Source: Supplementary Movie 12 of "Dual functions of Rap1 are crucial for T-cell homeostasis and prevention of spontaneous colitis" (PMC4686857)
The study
The authors delete Rap1a and Rap1b in mouse T cells, or knock them down in a lymphoid cell line, and test how Rap1 affects cell-surface behaviour, rolling and arrest under flow, and homing to tissues. They also examine ERM proteins (ezrin, radixin, moesin), which link the plasma membrane to the actin cortex, and the kinase LOK, which phosphorylates them.

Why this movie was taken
It belongs to a comparison of membrane blebbing in Rap1-/- CD4+ effector/memory T cells carrying control virus or a lentivirus for T567E ezrin, a mutant mimicking phosphorylated ezrin. This file is the T567E ezrin condition; the control is a separate movie. The cells came from mice with colitis and were cultured under TH17-polarizing conditions. One greyscale panel shows a single cell; it looks like transmitted light, with no fluorescent marker stated. Whether chemokine was present is not stated for this movie. The printed clock runs from 0 to about 236 s over 30 frames, about 8 s apart. Scale bar 10 µm.

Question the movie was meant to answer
Does this cell form membrane blebs during the recording and, if so, how often, where and for how long?

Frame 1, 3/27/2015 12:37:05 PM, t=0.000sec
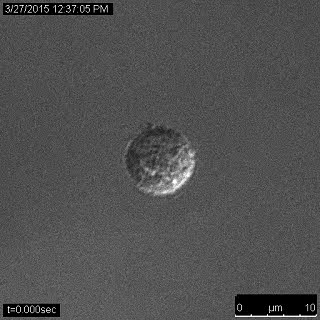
This T cell holds its shape by balancing internal pressure, generated largely by myosin II squeezing the cortex, against the bonds that pin its plasma membrane to cortical actin. ERM proteins form many of those bonds: once phosphorylated near the C-terminus (T567 in ezrin, by LOK among other kinases), they open and bridge membrane proteins to F-actin. Where the bonds fail or the cortex tears, cytosol pushes the bare membrane out as a smooth, rounded bleb; in other cells it swells within seconds, then retracts over tens of seconds to a couple of minutes as actin, ERM proteins and myosin reassemble beneath it. This cell lacks Rap1 but carries T567E ezrin, which should link membrane to cortex without needing that phosphorylation, so the recording tests how stable its surface is.

At the start the cell is round and unpolarized, about 8.5 µm across, with no leading edge or uropod and no large bleb. Its surface is not perfectly smooth: fine, irregular projections fringe part of the shaded margin and a small knob sits on another flank. These could be microvilli, small ruffles or a tiny bleb; one frame cannot separate them. The relief shading inside reflects optical gradients, so it does not map ezrin or actin.

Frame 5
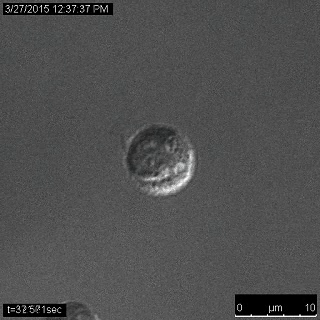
The T cell keeps a compact body through this half-minute, as expected if its membrane stays pinned to the cortex: it remains round, about 8.5 µm across, and no smooth, rounded bleb swells from its margin. The small knob seen at the start is gone by 8 s, too brief and small to call a bleb. A fine fringe is still visible along part of the shaded edge at 24 s, which favours microvilli or tiny ruffles. At 33 s a faint thread stands off that same flank, by about 1-2 µm, so the surface is beginning to send something out. At 8 s sampling, a small bleb lasting only a few seconds could still be missed.

Inside, a large rounded body, probably the nucleus, becomes distinct, with a crescent of granular cytoplasm beside it. The outline holds while this view emerges, so the cell probably rolled slightly or changed focal level rather than reorganizing its interior; the fading coarse texture is weak evidence, because image grain falls over the whole field. What looks like another rounded cell sits at the field edge at 33 s only, so loose cells may be moving in this medium. The stable outline fits T567E ezrin holding membrane to cortex, but cannot show causation.

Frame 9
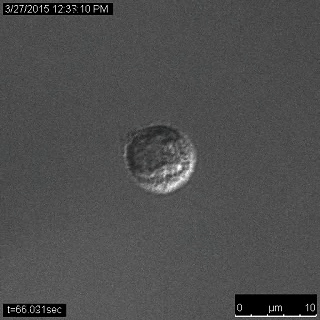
The T cell now sends out a thin, ragged membrane extension on one flank, its largest surface event so far, while the rest of its outline stays round. Faint threads stand 2-3 µm off that flank at 41 s. By 49 s they form a ragged, tapering flap reaching about 2-2.5 µm. At 57 s it is much fainter but reaches just as far, so it thinned or tilted out of focus before it shortened. By 66 s only a ruffled fringe about 1 µm high sits on the same flank.

A newly detached, pressure-driven bleb is typically a smooth dome, so by shape this is more like an actin-supported ruffle or folded sheet. But in the control-virus movie of this comparison the Rap1-/- cell's projections are also mostly thin flaps and threads rather than domes, so this is a probable counterpart of what the study scores as blebbing. I therefore count no domed bleb but one ragged, bleb-like extension.

T567E ezrin need not be its cause: T cells from T567E ezrin mice had unchanged microvillus length and number [PMC7073024]. Activity keeps returning to one flank, suggesting a local patch of weak attachment or actin assembly, yet the cell stays unpolarized.

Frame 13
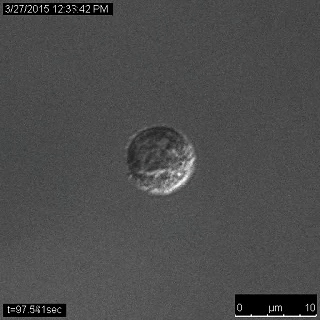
The T cell takes back its ragged extension and returns to a nearly smooth sphere. The fringe seen at 66 s is a small knob on the same flank at 73 s. At 81 s a low rim with fine hairs up to about 1 µm remains there, and by 98 s that stretch is almost clean. From the first thread at 33 s to these last hairs, the episode occupied one flank for about 50 s. That lifetime falls within the range of a bleb's growth and retraction, so timing alone cannot exclude one; the ragged shape still favours a folded sheet, ruffle or microvillus cluster that disassembled or folded flat. Tilting out of focus could look similar. The low rim might be a shallow membrane lift, but it never swells, and relief contrast can also draw a pale edge.

By 98 s a tiny irregular bump sits farther along the margin, which weakens my idea of a single fixed site of activity. Inside, the granular cytoplasm shifts and its border with the probable nucleus straightens, through organelle movement or slight rolling. Diameter holds near 8.5 µm. After almost 100 s I count no domed bleb and one ragged, bleb-like extension.

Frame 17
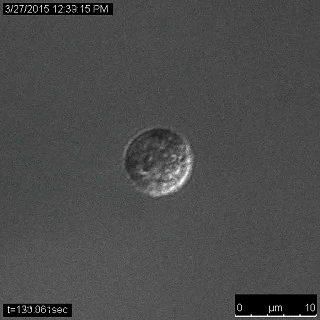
The T cell's surface stays quiet through another half-minute: it stays round and about 8.5 µm across, and neither a dome nor a second ragged extension leaves its margin. The tiny irregular bump seen at 98 s is still faintly visible at 106 s and hard to find afterwards, consistent with a short-lived microvillus or small ruffle. A thin pale rim along the shaded flank persists from 114 to 130 s without widening, so a contrast edge is now likelier than the membrane lift I considered earlier. At 130 s the lower margin looks slightly angular, too shallow to call a bleb.

The interior changes more than the surface. The probable nuclear border arches at 106 s, then breaks up, and by 130 s small rounded granules, perhaps vesicles or mitochondria, lie across the cell. Organelles may be moving, but a slight roll or focus change would also expose a different layer without altering the outline. Strong membrane-cortex linkage would predict this quiet surface, though low cortical tension could look the same.

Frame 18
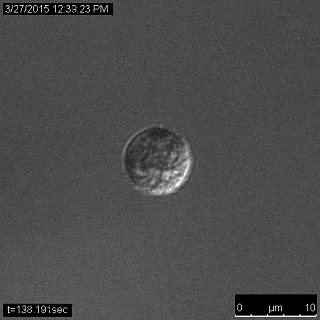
The T cell's surface stays quiet over these 8 s: it stays round at about 8.5 µm, and neither a dome nor a ragged flap leaves its edge. The slightly angular lower margin seen at 130 s has rounded out again, so it was at most a brief, shallow distortion, or a change in which level of the cell was in focus. A minute point now stands on the shaded margin, possibly a microvillus tip, but it is barely above the image noise.

Inside, the scattered granules give way to curved ridges bordering a smoother central area, perhaps the nucleus with folded membranes or elongated organelles around it. So complete a change in 8 s beneath an unchanged outline favours a roll over wholesale organelle rearrangement. The outline is equally sharp at both times, which makes a focus shift less likely, though some organelles may also have moved.

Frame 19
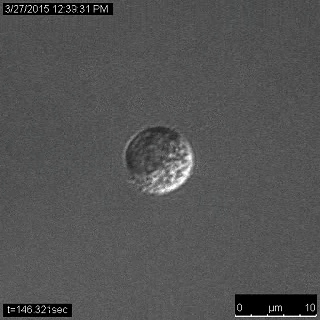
The T cell still shows no bleb, but a short stretch of its margin has become uneven. Where the edge was fairly clean at 138 s, it now looks frayed and slightly flattened, with fine granular texture running right up to it. No smooth dome or long flap stands beyond the outline, so small ruffles or a patch of microvilli rolling into view fit better than membrane peeling off the cortex. This stretch lies where relief contrast passes from dark to bright and edges show poorly, and both outline sharpness and image grain rise in this frame, so much of the fraying may be optical. The minute point on the shaded margin is gone, leaving its identity open.

Inside, the curved ridges are replaced by coarse granular cytoplasm on one side of a smoother region, probably the nucleus, much like the earlier nucleus-and-crescent view. That partial return, with a crisper outline, supports rolling or a focus change, although organelles may move too. The cell remains about 8.5 µm across and unpolarized.

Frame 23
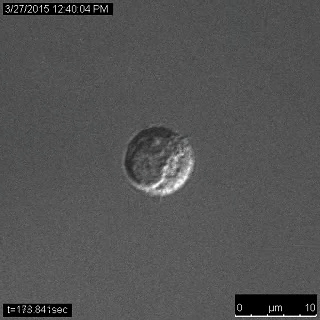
The T cell shows only fine, narrow projections, with no pressure-driven swelling and nothing like the ragged flap of 41-57 s. The frayed stretch of margin persists at 154 s, then gives way to a cleaner edge by 162 s. From then on a tiny point stands at the lower margin in three successive frames, ending as a faint hair under 1 µm long at 179 s. Its narrowness and persistence suggest a microvillus or short filopodium supported by bundled actin. By 179 s a thin, irregular streak also stands off the opposite shoulder, probably a small ruffle or microvillus; neither projection is domed like a bleb.

Inside, a smooth body, probably the nucleus, regains a sharp curved border against a granular crescent of cytoplasm. This view emerges over several frames while the outline holds at about 8.5 µm, so slow rolling or focus drift remains likelier than wholesale reorganization. After almost three minutes I have seen no domed bleb and one ragged extension, within the 8 s sampling limit.

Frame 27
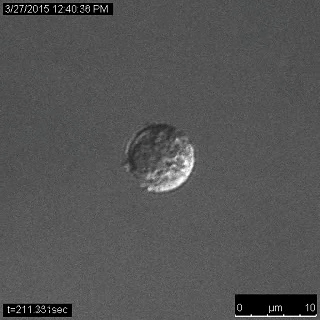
The T cell roughens part of its surface but still shows no clear pressure-driven bleb. From 187 s, the margin between the shaded flank and the lower edge frays. By 195 s it is ragged with small tufts, one of them at the lower margin where the fine hair stood at 179 s; that tuft is gone by 203 s, so the site may have carried a fold or microvilli that swung out of focus and back. By 211 s an irregular knob stands somewhat under 1 µm off the neighbouring flank. The knob is jagged rather than domed and appears within an already rough stretch, so an actin-supported ruffle or microvillus cluster is likelier than a bleb, though a tiny bleb remains possible. The gap in the outline on the opposite shoulder is weaker evidence, because relief contrast nearly cancels there.

The probable nuclear border fades by 203 s into granular cytoplasm, and a thin arc appears just inside the shaded margin, perhaps a surface fold or organelle boundary. Rolling or focus drift could produce this, and could also bring existing projections into view. The cell stays about 8.5 µm across and unpolarized.

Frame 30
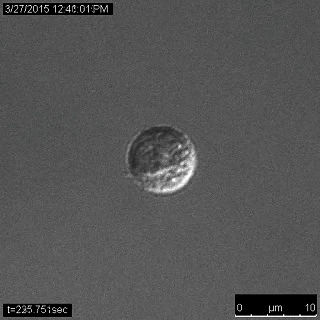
The T cell ends the recording as it began, round and about 8.5 µm across, with no bleb on its surface. The jagged knob seen at 211 s is gone by 219 s, and the ragged margin beside it smooths by 228 s. Loss within about 8 s is faster than the 1-2 min blebs often need to retract [PMC4632591], so a ruffle or microvillus cluster folding down or leaving focus remains likelier. At 236 s a faint, uneven tuft stands off nearly the same flank, either a new projection or the old one back in view. Inside, the thin arc fades and a sharp border, probably nuclear, again separates a smoother region from granular cytoplasm.

My final count is no domed bleb in about 236 s, one ragged, bleb-like extension lasting about 50 s on one flank, and otherwise only projections under about 1 µm. The control-virus cell, by contrast, has ragged flaps and threads during the whole of its similar recording, often on several sides at once. The difference fits T567E ezrin strengthening membrane-cortex linkage, but it rests on one cell per condition; events shorter than 8 s or out of focus could be missed.

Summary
A T cell stays round when bonds between plasma membrane and cortical actin withstand the pressure generated by cortical contraction. Active ERM proteins supply many of those bonds, and T567E ezrin should do so without T567 phosphorylation. This Rap1-deficient cell stayed about 8.5 µm across and unpolarized from 0 to 236 s, and no smooth dome swelled from its surface. Its one larger event was a ragged extension on one flank: a faint thread at 33 s, a flap reaching about 2-2.5 µm at 49 s, a fainter streak just as long at 57 s, and only hairs about 1 µm high by 81 s. Otherwise it made small projections: fine fringes at 0–24 s, a narrow hair at about 162–179 s with a tuft at the same place at 195 s, a jagged knob at 211 s that was gone by 219 s, and a faint tuft at 236 s. Their shapes suggest ruffles, microvilli or short filopodia, although actin was not labelled. The probable nucleus and granular cytoplasm repeatedly changed appearance beneath a stable outline, probably through rolling and focus drift, perhaps with some organelle movement.

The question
I saw no smooth, domed bleb in about 236 s. Whether the count is zero or one depends on definition. The control-virus Rap1-/- cell (Supplementary Movie 11) projects mostly ragged flaps and threads rather than domes, up to about 3 µm long, often on several sides at once and throughout its recording. By that standard this cell made one bleb-like extension, confined to one flank and lasting about 50 s (33 to 81 s, to within one 8 s frame), and was otherwise quiet; the knob at 211 s, under 1 µm, might be a tiny bleb. The frames at 0, 138, 179 and 236 s show the compact round outline. Small blebs, those lasting under 8 s, or those above or below focus could be missed. The contrast with the control fits T567E ezrin suppressing blebbing, but one cell per condition cannot establish it; many cells are needed.

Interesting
First, the one large extension was ragged, like the control's projections, whereas the Rap1-knockdown lymphoid cell in Supplementary Movie 6 shows smooth domes. In effector T cells, "blebbing" may therefore include folded sheets or ruffles as well as detached membrane. I am confident of the shapes, unsure of the mechanism. T567E ezrin need not add microvilli: T cells from T567E mice had normal microvillus length and number [PMC7073024]. Faster imaging with an actin reporter and membrane dye would show whether such flaps lack actin when they first emerge.

Second, the probable nuclear border returned at different angles at 66, 179 and 236 s. The whole cell may roll, or the nucleus may turn inside it; outline sharpness also varied, so focus drift contributes. My confidence in rotation is low to moderate. Three-dimensional imaging of labelled nucleus and surface beads would separate these.

Third, the cell never polarized. T cells from T567E ezrin mice had raised membrane tension and migrated poorly [PMC7073024], so excess linkage might hinder polarity, but lack of chemokine or adhesion explains it equally well. My confidence in a causal link is low. Adding chemokine on ICAM-1 and measuring polarity and membrane tension would test it.

